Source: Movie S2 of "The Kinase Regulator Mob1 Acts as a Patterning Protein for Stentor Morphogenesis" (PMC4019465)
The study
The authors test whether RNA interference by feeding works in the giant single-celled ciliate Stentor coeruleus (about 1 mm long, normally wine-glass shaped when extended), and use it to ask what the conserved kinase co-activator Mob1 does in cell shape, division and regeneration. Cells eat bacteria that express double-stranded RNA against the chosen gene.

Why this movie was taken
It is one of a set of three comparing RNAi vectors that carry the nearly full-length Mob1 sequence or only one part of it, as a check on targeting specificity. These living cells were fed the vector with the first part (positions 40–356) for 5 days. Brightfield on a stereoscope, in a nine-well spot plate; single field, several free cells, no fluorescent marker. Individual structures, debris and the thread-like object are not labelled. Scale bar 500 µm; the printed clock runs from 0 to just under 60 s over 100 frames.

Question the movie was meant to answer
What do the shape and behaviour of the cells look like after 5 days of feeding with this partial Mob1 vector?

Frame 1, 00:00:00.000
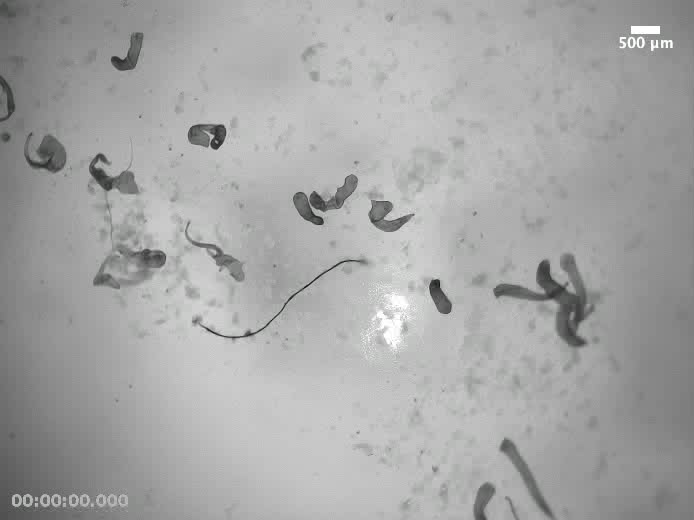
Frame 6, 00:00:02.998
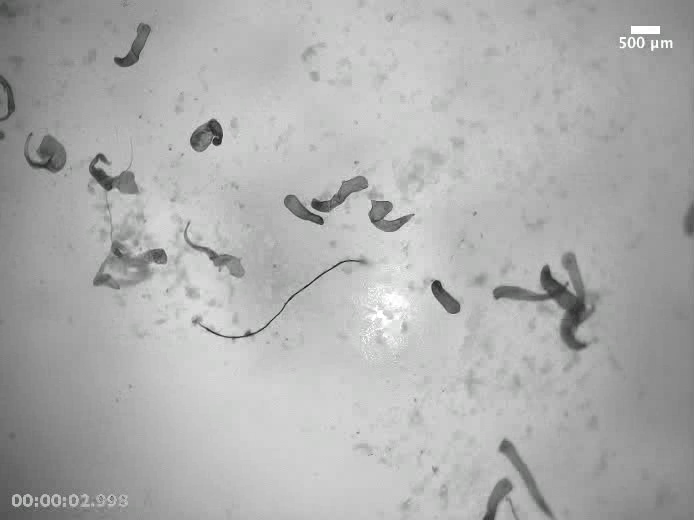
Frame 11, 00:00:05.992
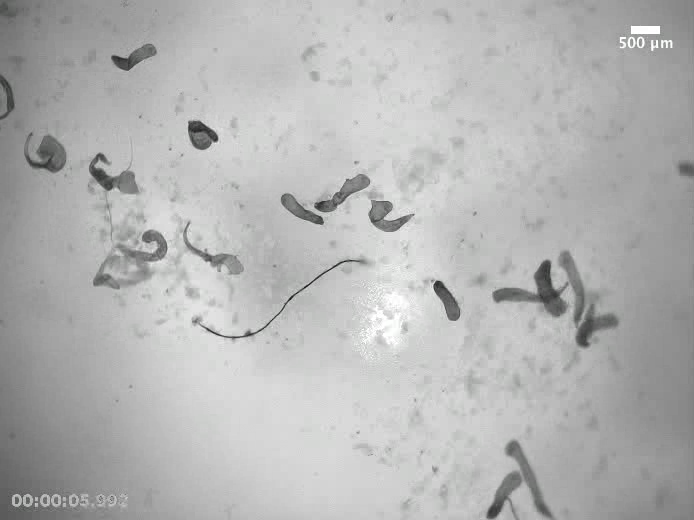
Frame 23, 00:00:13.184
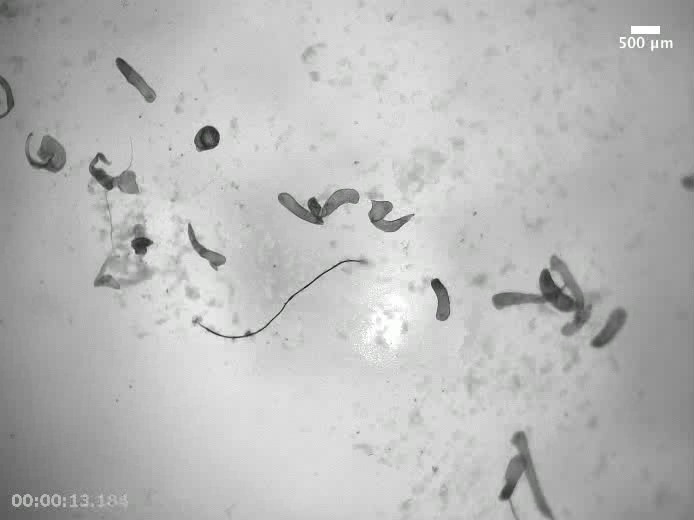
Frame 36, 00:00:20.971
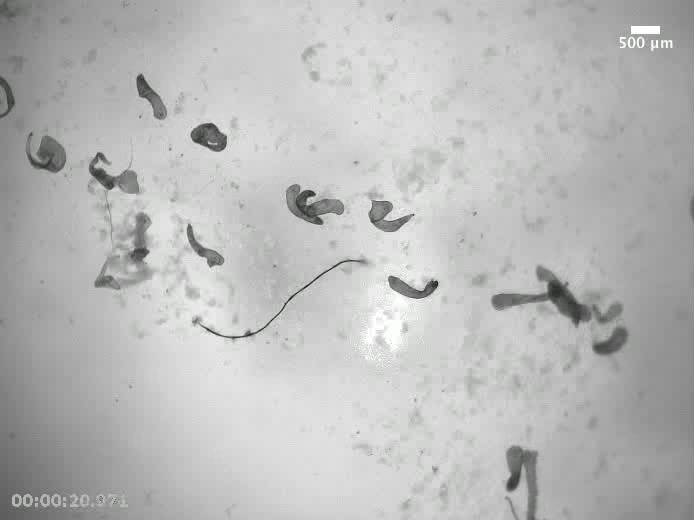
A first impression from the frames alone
Single cell with short side projections, showing a spine and an opposite lobe after its tail has shortened. Seen: short projections before the 6 s shortening, then a spine on one side and a lobe on the other in frames 74-97, still there as the cell turns and bends. Most other branching in the field separates into overlapping cells, but this did not separate before the rod arrived at the end. Inference: it could be an early extra posterior, a step between the elongated and many-protrusion Mob1 forms. Adhering debris, a fold or a second small cell is not excluded.

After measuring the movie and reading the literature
One Mob1-depleted Stentor with short side outgrowths
In a film of about 15 separate cells or cell clumps, one cell carries short outgrowths that move with its body and look like the early extra-tail stage the paper already describes for cells lacking Mob1.

What could not be tested comes first. There is no stain for holdfast, mouthparts or ciliary rows, and 60 s is too short to watch a tail grow. The film can show that outgrowths belong to a cell, not that they are tails or that Mob1 loss caused them.

Stentor cells losing Mob1 first lengthen, then grow extra tails. Here 1 cell, in a field of 15 segmented cells or clumps, clearly carries side outgrowths; two clumped objects could not be resolved. At the start it is held by a thin tail and bears pegs at the tail-body junction and under the body, and a barb near the broad end. Between frames 11 and 12 it contracts in 0.6 s, area falling from 672 to 480 px, while a neighbour stays at 751 px. One flap remains visible, but the other pegs cannot be followed. From frame 72 a left spine and a broader right lobe emerge, each very roughly 0.2 mm long. Over frames 74-96 the spine tip travels 28 px, the body 20 and the main tail tip 22, while a nearby debris patch moves 0.1 px or less up to frame 90.

Some results went the other way. Counting branch ends is not specific: a plain rod can score three and overlapping clumps up to ten. The right lobe shortens to about 125 µm by frame 94, as a fold would. The case therefore rests on the left spine, the flap that lasts through contraction, and the direct views.

The full-length-vector movie is full of many-tailed cells. The other half-vector movie has one candidate, perhaps two overlapping cells. Control stills show none, but there is no control movie.

The reading as an early extra posterior is the best fit, at about 75%, and is already the paper's account. Its text describes ectopic tails, conversion of elongated cells to the many-tailed form, and identical phenotypes with either half of the gene. Fig 5F shows a similar intermediate, and Fig S9 a small many-tailed minority at 120 h. Fig S8's attached daughters look different, each with a broad oral end. Tubulin loss can also give an ectopic posterior, so shape does not prove cause. An injection study reports the same sequence.

What is left is an annotation point: the legend calls the cells elongated, and one of them appears to have gone further.

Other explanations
1. Folds or oral-rim corners of a twisted elongated cell: about 14% for all projections; quite likely for the barb and possible for the lobe. For: the lobe shortens by frame 94, and the paper describes twisted cells. Against, for the left spine: thin, free and visible over about 20 frames.

2. A second small cell overlapping or stuck: about 5%. Against: no separation in 60 s and projections from several points.

3. Failed cytokinesis: about 3%. Fig S8 shows attached daughters end to end, each with a broad oral end; no second oral end is seen here, and division was in under 5% of cells.

4. Adhering debris: about 3%. Against: co-movement with the body while local debris is static; a stuck particle carried along is not excluded for the small barb.

Cause is a separate question: tubulin RNAi (Fig S2D) and surgical cortical breaks also give ectopic posteriors, so the shape alone does not show that Mob1 loss caused it.

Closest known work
PMC4019465 (opened, the source): same gene, phenotype and intermediate stage. Left as new: only that one cell in the 40-356 movie, whose legend says elongated, already bears outgrowths.

PMC13254835 (opened): mob1 dsRNA injection; disproportionate cells then grow multiple posterior-like protrusions. Same sequence, different delivery.

PMC4019467 (opened): commentary restating multiple posteriors.

PMC9371601, PMC7830263, PMC10374459 and PMC9882060 appeared in searches only; not opened. A Mob1/ciliate polarity search gave nothing closer by its openings.

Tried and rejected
First segmentation run returned no output; replaced by a per-frame threshold. Skeleton end-count was tried as a detector across the field and failed as a specific test: simple cells often score 3 ends and clumps 6-10. Low solidity alone also fails on clumps and curved cells. One debris drift value was discarded because the cell had approached the box. Frame 100 was not segmented because the arriving rod touches the cell. Thread-bearing and clumped objects at upper left could not be separated from overlap.

